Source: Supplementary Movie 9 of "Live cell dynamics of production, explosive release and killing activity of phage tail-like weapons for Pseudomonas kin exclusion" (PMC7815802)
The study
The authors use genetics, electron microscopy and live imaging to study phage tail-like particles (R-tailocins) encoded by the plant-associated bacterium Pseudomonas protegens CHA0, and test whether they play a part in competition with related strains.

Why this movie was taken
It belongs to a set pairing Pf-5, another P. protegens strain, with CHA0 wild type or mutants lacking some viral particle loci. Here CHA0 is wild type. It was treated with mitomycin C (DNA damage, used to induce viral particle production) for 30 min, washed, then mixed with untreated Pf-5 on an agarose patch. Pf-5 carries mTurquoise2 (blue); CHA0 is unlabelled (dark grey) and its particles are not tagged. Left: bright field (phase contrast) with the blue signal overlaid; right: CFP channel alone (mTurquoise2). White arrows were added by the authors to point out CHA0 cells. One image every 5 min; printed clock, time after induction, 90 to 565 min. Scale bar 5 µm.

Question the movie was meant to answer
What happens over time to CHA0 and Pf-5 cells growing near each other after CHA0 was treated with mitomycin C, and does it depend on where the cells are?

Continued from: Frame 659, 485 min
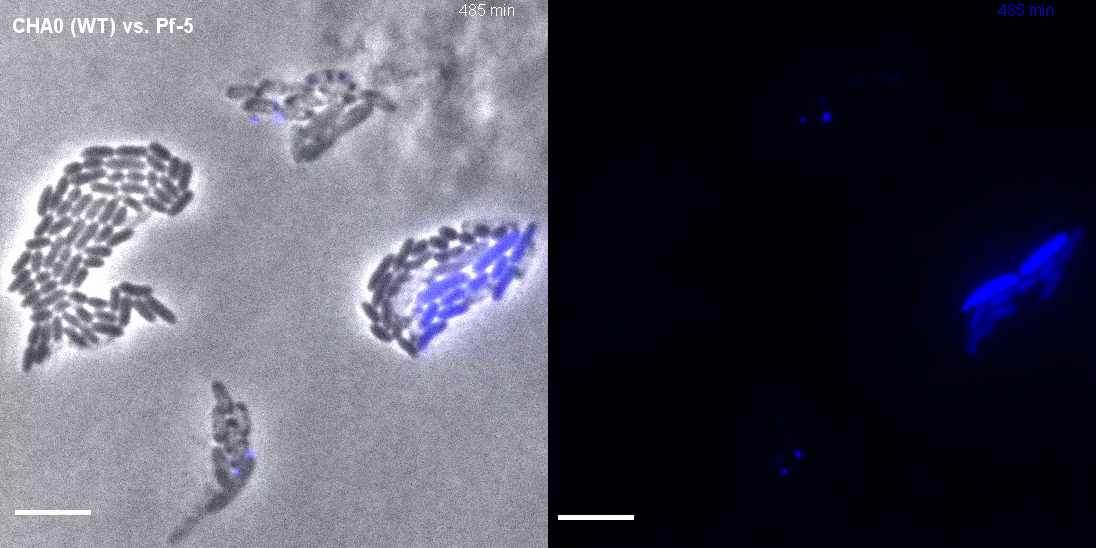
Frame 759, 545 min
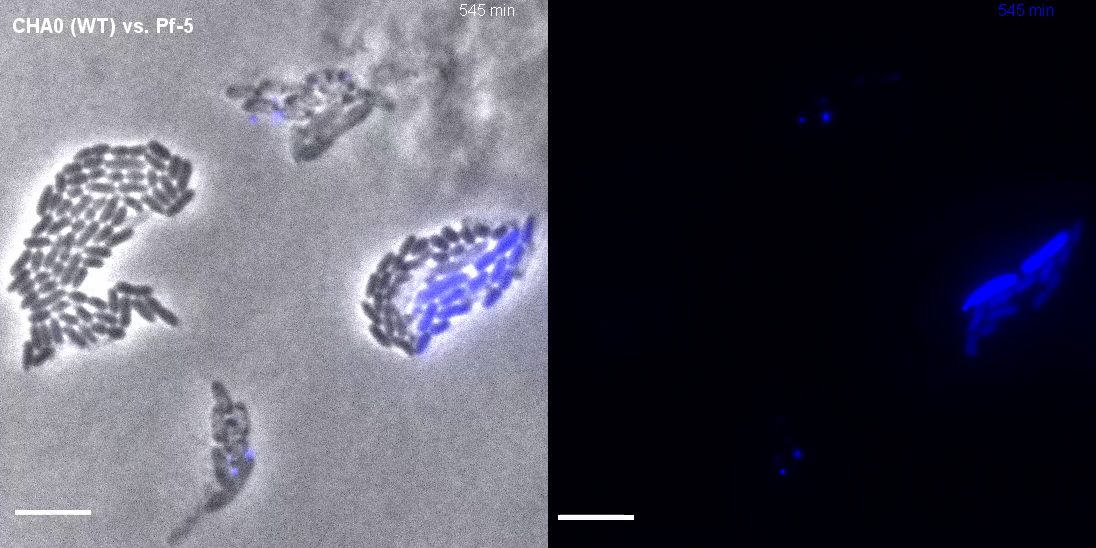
The community has slowed greatly, but Pf-5 survivors are still dividing. In the right-hand group, a dimmer Pf-5 cell on the outer edge splits at about 515 to 525 min and another has separated by 545. One of the two broad, very bright Pf-5 cells, which has barely lengthened for hours, shows a constriction at midcell by 545 min. A cell that can place and close a septum still has energy and a working envelope, so this survivor was probably stalled, not dying.

No CHA0 or Pf-5 cell visibly lyses in this hour, and labelled area grows by only a few per cent. CHA0 far from any Pf-5 merely shuffles at one tip, with perhaps a few late divisions, so the slowdown is shared and probably reflects depleted nutrients or oxygen rather than attack.

The survivors retain mTurquoise2 about 110 min after the neighbouring CHA0 cell lysed, so the delayed death I left open is now less likely. Slow metabolism could also limit new particle production and the leakage that reveals a hit, so survival need not mean resistance.

Two mixed groups have lost all intact Pf-5 and one has not. With no Pf-5-only group here, the field cannot show how Pf-5 fares away from CHA0.

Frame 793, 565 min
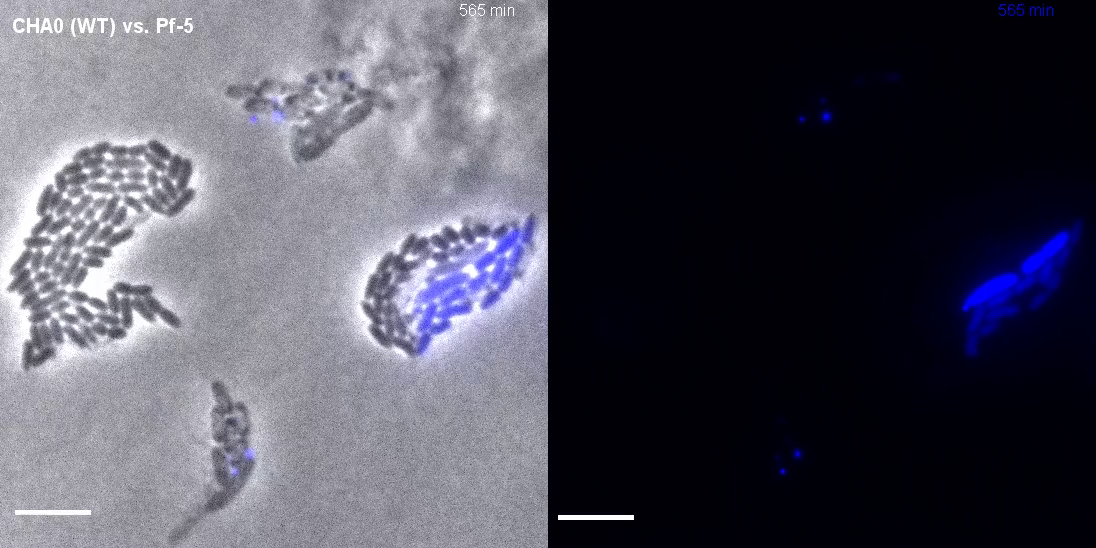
A broad, bright Pf-5 survivor is dividing as the movie ends: the midcell constriction seen at 545 min deepens, and by 565 phase contrast shows two separated halves, both full of mTurquoise2. At least this Pf-5 cell has recovered from its long stall or was never fatally hit. Every other survivor keeps its signal, no cell visibly lyses, and neither strain otherwise enlarges much, so both are probably near stationary phase.

Pf-5 is lost from two mixed groups and partly lost from the third, while the CHA0-only colony stays dense, even around what is probably the old ghost. Location matters, but not simply: Pf-5 deaths began beside the first burst, intact CHA0 contact was not enough, and survivors close to a late lysis show that proximity is not sufficient either.

Untagged particles cannot identify the weapon here. In the companion movies, induced CHA0 left with only tailocin #1 also stalls and empties Pf-5, whereas CHA0 left with only tailocin #2 lets Pf-5 multiply beside it. Tailocin #1 is thus the likeliest cause, and CHA0's phages are not needed. An untreated Pf-5-only control would still help measure spontaneous death.

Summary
Mitomycin C damages CHA0 DNA. In pseudomonads, such damage activates tailocin and prophage genes through RecA, and releasing the particles requires the producer to lyse. One CHA0 cell was already pale at 90 min, while most cells of both strains grew until about 180 min. An isolated Pf-5 death at 150–155 min had no visible CHA0 lysis beside it. In the lowest group, a CHA0 cell swelled at 180 min and burst by 185; its sister became a ghost by 210. From 185 min Pf-5 growth fell in all three mixed groups, most beside the burst, while CHA0-only groups kept expanding. The lowest group lost mTurquoise2 from 210 min and had no intact labelled cell by 245; the uppermost lost its last by 275. The right-hand group lost several Pf-5 cells from 230, but others kept their reporter to 565 min, even after a nearby CHA0 cell lysed around 435, and some divided late. CHA0-only groups multiplied, then slowed with the survivors, probably as resources ran down. No particle was visible, but companion movies point to tailocin #1.

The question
Some CHA0 cells lyse while others divide, and many Pf-5 cells in mixed groups stop growing, then leak their contents. Location matters in part: in the lowest group (180–245 min) a CHA0 burst is followed by broadly near-to-far Pf-5 death, while CHA0 around the old ghost keeps dividing (90–270 min). Contact with intact CHA0 did not prevent Pf-5 growth before 180 min. Yet the stall at 185 min also reached groups some 20 µm from the burst, a range that tagged tailocins cover in another of the study's movies. Only the lowest group has a sharply timed burst before its deaths; elsewhere CHA0 cells paled slowly, in the uppermost group from about 175 min and in the right-hand one from about 225. The right-hand survivors (435–565 min) show that proximity is not sufficient. This movie alone cannot name the weapon. In companion movies, CHA0 with only tailocin #1 stalls and empties Pf-5, while CHA0 with only tailocin #2 does not. Related work finds that Pf-5 lacks tailocin #1, is sensitive to it, and needs its O-antigen for that sensitivity (PMC9213528).

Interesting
First, Pf-5 stalls about 25 min before it first leaks. From 180 to 200 min labelled area rises only about 1, 8 and 15% in the lowest, uppermost and right-hand groups, against a third before, yet reporter brightens most where growth falls most, as if each cell kept making it. R-pyocins are reported to depolarise at once (PMC12694933), so the delay is puzzling. The timing is clear, the mechanism tentative; reporter maturation could contribute. A membrane-potential dye and a translation blocker would test it.

Second, the uppermost Pf-5 row empties almost synchronously between 270 and 275 min. Dying Pf-5 may release its own phage, tailocins or lytic enzymes, amplifying the attack. The relay is speculative; Pf-5 lacking its own lysis genes would test it.

Third, two right-hand Pf-5 survivors become broad and very bright while barely elongating, and one constricts from about 545 min and divides by 565. At least that cell was stalled, not doomed. An SOS reporter and transfer to fresh medium would show whether survivors recover or resist.

Fourth, CHA0 dies in two ways: one cell rounds up and vanishes, while others fade into persistent ghosts. Wall digestion may differ, or some may die of DNA damage without releasing particles. Imaging tagged tailocins in holin and endolysin mutants would link death mode to release.

